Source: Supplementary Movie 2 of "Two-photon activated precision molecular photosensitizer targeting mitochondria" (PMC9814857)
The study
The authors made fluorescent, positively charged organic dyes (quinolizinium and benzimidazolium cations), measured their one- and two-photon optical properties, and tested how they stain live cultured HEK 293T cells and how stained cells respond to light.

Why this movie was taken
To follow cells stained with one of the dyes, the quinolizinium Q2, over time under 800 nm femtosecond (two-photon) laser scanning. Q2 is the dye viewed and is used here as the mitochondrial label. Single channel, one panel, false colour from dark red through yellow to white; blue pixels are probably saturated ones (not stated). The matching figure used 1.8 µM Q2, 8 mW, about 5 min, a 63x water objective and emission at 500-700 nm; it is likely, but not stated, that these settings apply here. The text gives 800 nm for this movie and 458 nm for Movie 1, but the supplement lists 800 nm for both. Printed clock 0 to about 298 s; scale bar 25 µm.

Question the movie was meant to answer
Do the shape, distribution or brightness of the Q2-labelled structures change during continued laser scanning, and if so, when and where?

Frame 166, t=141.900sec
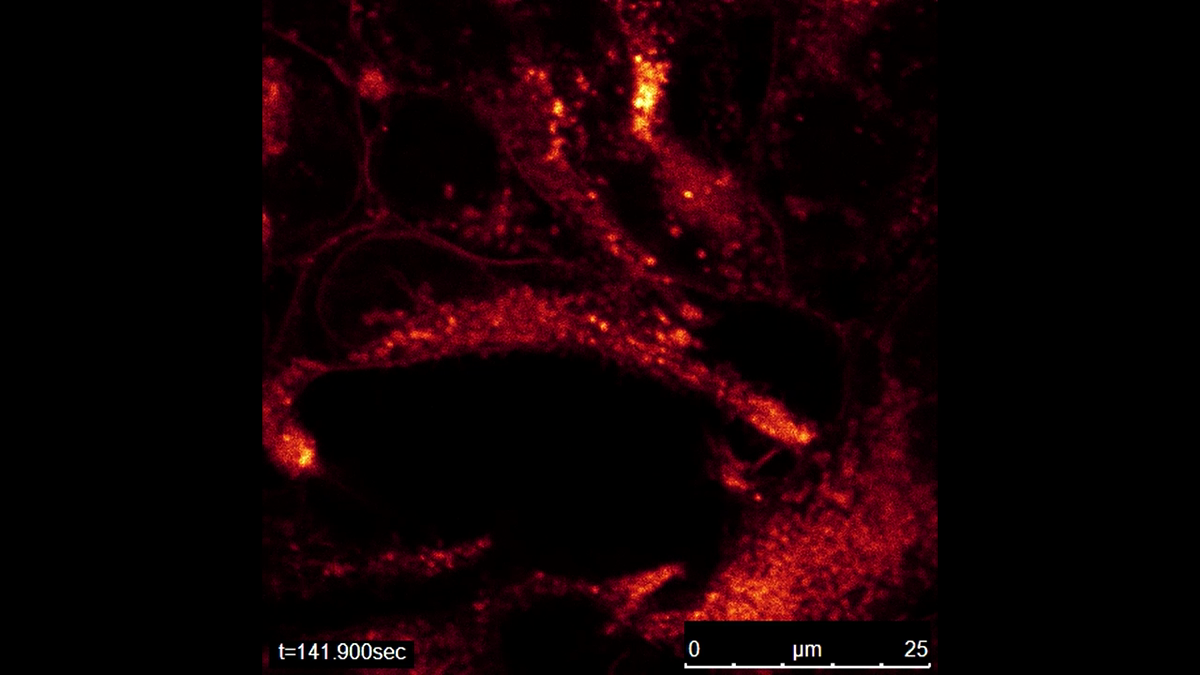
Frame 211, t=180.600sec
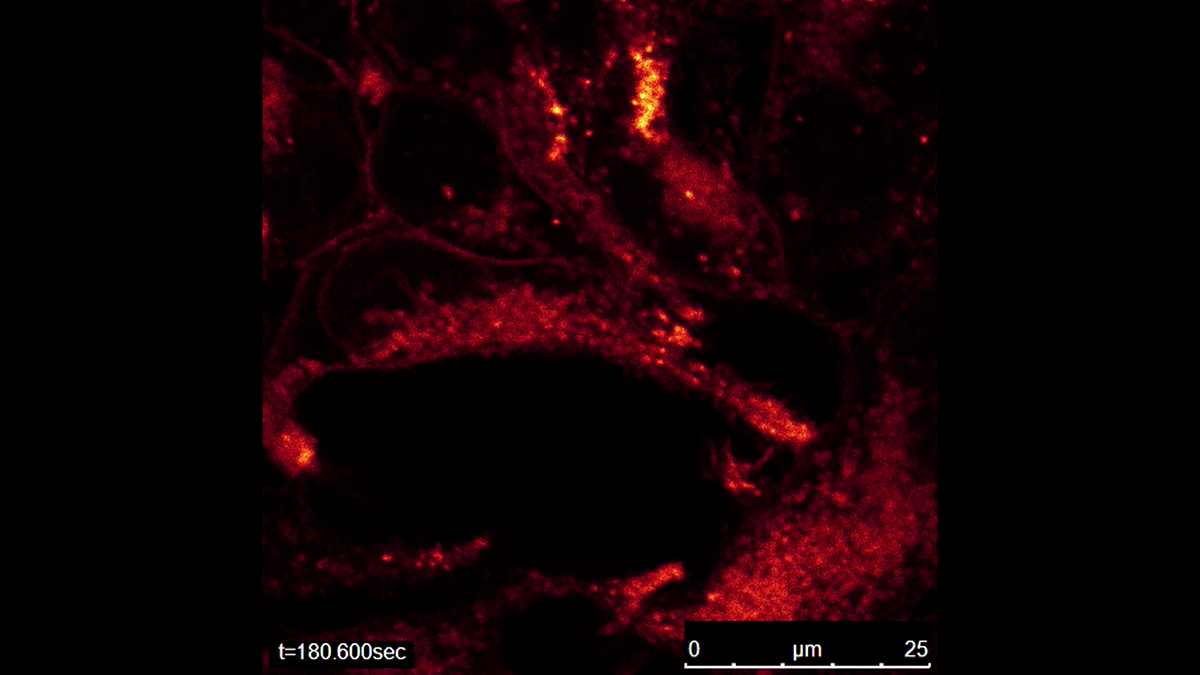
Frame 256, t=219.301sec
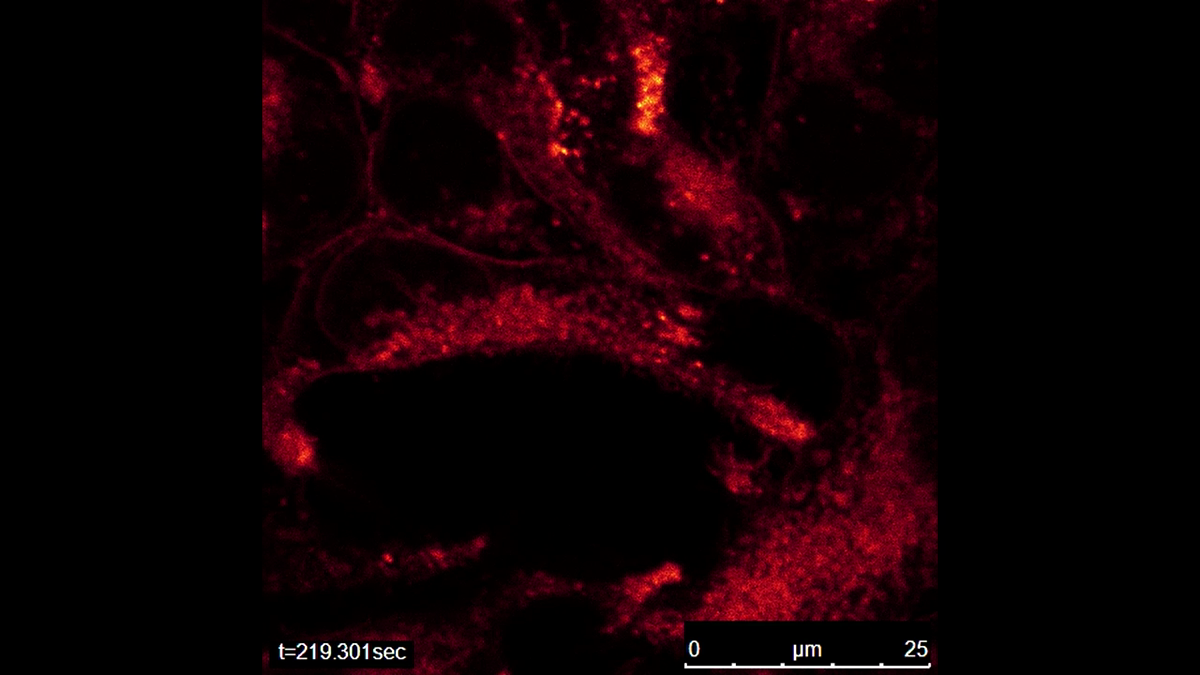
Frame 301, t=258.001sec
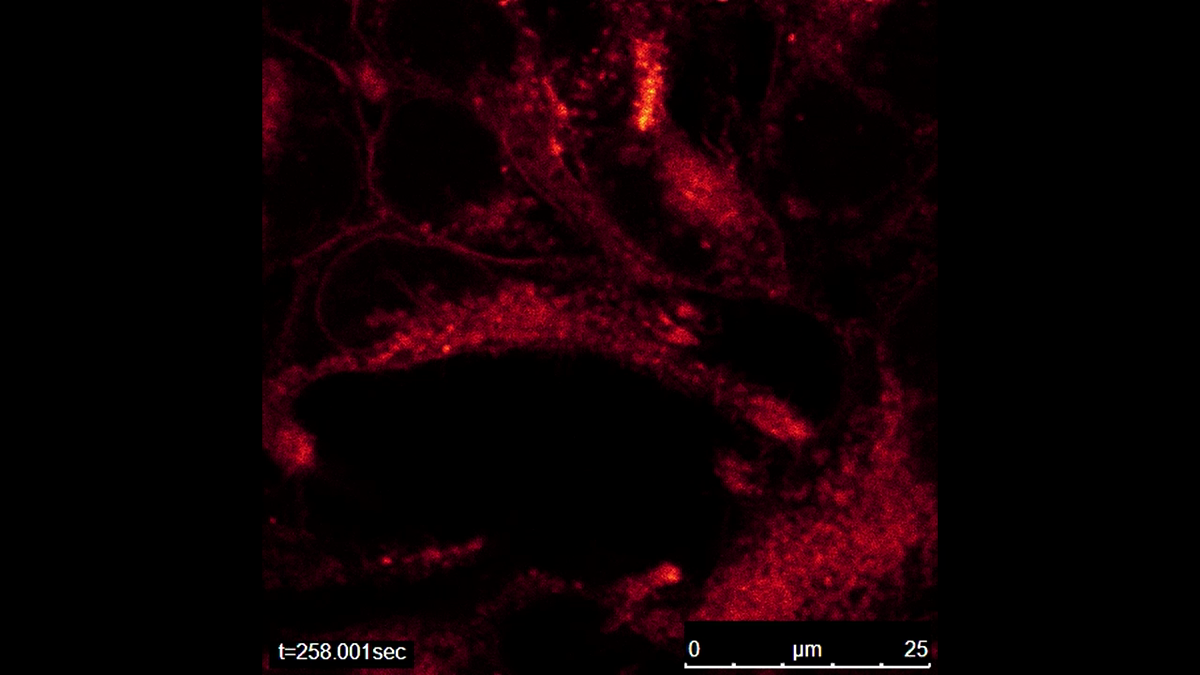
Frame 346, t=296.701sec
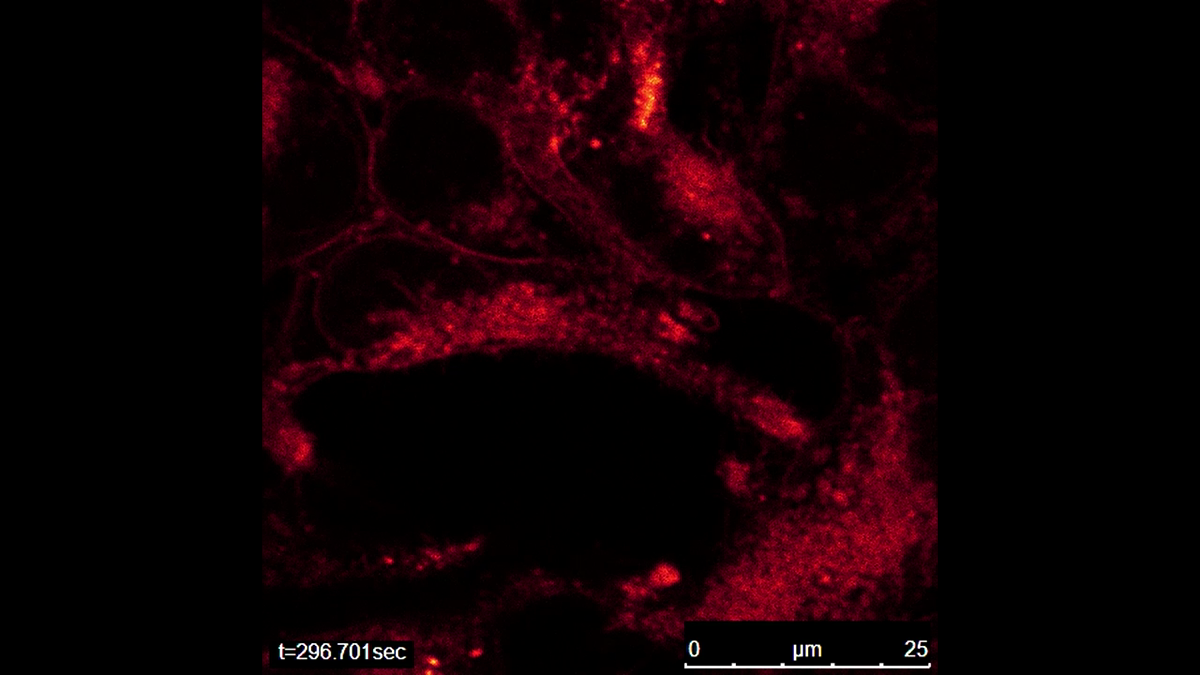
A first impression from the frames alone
Separate, initially weak sites become brighter or more beaded in a similar late window. Seen: while most cytoplasm dims, the upper row and the right group brighten from about 115-120 s. The thin file below the gap, dull at the start, shows distinct bright beads by about 110-180 s. The right group was present at the start as dim parallel rods, so the bright bodies may be organelles that began with little dye. Inference: dye released by failing neighbours could reload surviving polarised mitochondria or lysosomes, even in another cell. A shared cause such as axial drift, or one-cell effects such as dequenching, would also give several sites similar timing.

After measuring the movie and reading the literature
Late brightening is probably a small focus shift
In one movie, several dye-stained spots brighten together near 165 seconds, but far-off places rise and cell bodies dip at that same moment, so a slight shift of the image plane (not directly measured) explains the shared timing better than dye passing from dying to surviving mitochondria.

Two limits first: no z-stack or focus record exists, so a focus shift cannot be proved, and no marker of mitochondrial potential exists, so dye uptake cannot be tested directly. All counts come from one movie.

Cells stained with the cationic mitochondrial dye Q2 were scanned for five minutes at 800 nm, and cell bodies lose roughly half or more of their displayed brightness. The first reader saw three places that brighten late and suggested that dye from failing mitochondria reloads surviving ones. Two of three do brighten. The finger group goes from 94.5 to 133, peaking at 168 s; the thin lower file from 37.6 to 45.4, peaking at 157 s; both fall back. The file's beads were there at the start. The upper row began bright and dims overall, though signal spreads towards its ends.

Independent uptake should not make distant organelles flicker in step. Yet four sites do (6 of 6 pairs, r 0.46-0.69), while several large cell bodies flicker the opposite way. I learned this pattern only from images outside the hump, with all four sites masked. Of 2207 blocks, 185 follow the sites and 125 oppose them, against at most 95 and 97 in shifted controls. During the hump, 129 of 185 following blocks rise and 109 of 125 opposing blocks dip; the difference beats 39 of 39 shifted controls, and still does when everything within 80 pixels of the sites is removed. The pattern peaks at 167.7 s, with the finger group. So a field-wide cause with opposite signs is shown for this movie. That it is a focus shift is inferred; contraction of the cell layer would look alike.

Several results weaken the account. Only a minority of blocks carry the pattern, and about 130 of the 310 would arise by chance. Rank correlation with hump size is weak (0.16-0.31); the middle cell changes sign in one window. The index has an earlier peak near 61 s. Global sharpness shows nothing. The finger group gains twice as much as the file for the same flicker and its rods round up, so local reshaping adds to it.

For reloading, loss is fastest at 25-50 s, about two minutes too early, although a smaller second rise at 108-150 s keeps it possible. Movie 1 shows no shared window near 165 s. The paper shows end points only (Figs 7, 8, S18-S22). False signals from axial movement are known in two-photon imaging. Best filed as an imaging effect plus local reshaping.

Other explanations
As the main cause of the shared timing:
A. Whole-layer contraction or volume change: about 12%. For: cells are being damaged; same signs expected. Against: rapid back-and-forth flicker. Not separable from focus without z-stacks.
B. Independent local swelling, rounding or movement: about 8% as sole cause; about 60% as a contributor. For: finger rods become a round body beside a rim, the row spreads, the process tip moves. Against: synchrony at 4 sites and in blocks over 80 px away.
C. Dye released by failing neighbours reloading mitochondria or lysosomes: about 4%. For: sites began dim; dye is cationic; a membrane stretch gains (29 to about 45). Against: loss is fastest at about 25-50 s in the crescent and lower-right cell, about two minutes before the peak; the finger and file gain reverses; uptake would not make far blocks flicker in step and bodies in antiphase. Not excluded: loss in those two regions has a smaller second rise at about 108-150 s (crescent 0.19 to 0.37, large cell 0.49 to 0.68 per s), which fits release as well as focus.
D. Dequenching: about 3%. For: the mid-row was saturated. Against: dim sites were not dense; the gain reverses.
E. Laser power, gain, colour scale or compression: about 3%. Against: opposite signs at the same instants; compression not separately tested.

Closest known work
NEAREST: PMC7318612 (opened, passages): axial movement in single-plane two-photon imaging makes false intensity changes, correlated between synapses, that vanish after z-correction. Same: correlated changes at separate sites; differs: mouse brain with a reference z-stack proving it. Nothing of general interest is left as new; only this movie's instance.
PMC3587568 (opened, passages): TMRM in neurons, two-photon; dye leaves mitochondria and raises cytosolic signal; spontaneous rises show no coordination between cells. No refilling of dim organelles in the passages read.
PMC6009383 (opened, abstract only available): laser photosensitised damage makes unirradiated mitochondria in the same cell LOSE potential, opposite to reloading.
PMC10917768 (opened, passages): MitoTracker signal passes between cells in contact in co-culture; no photodamage.
PMC9814857 (source, opened): no such result.
Not opened: PMC13030966, MitoTracker moves from astrocytes to neurons without mitochondria.

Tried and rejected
Whole-field sharpness as focus measure: flat, noise-dominated, uninformative. Peak times of 690 transient sites: spread over 30-270 s with only a small bump at 165-180 s (74), so most do not share the window. Principal components: first component 5.6% against 5.0% shuffled in the main movie, barely above chance, so there is no dominant global mode without a reference; 7.4% against 3.4% in Movie 1. Movie 1 component sign counts: no matched control, not used. Lateral jitter: sub-pixel, correlates weakly with the sites; judged too small for the block changes (inference).

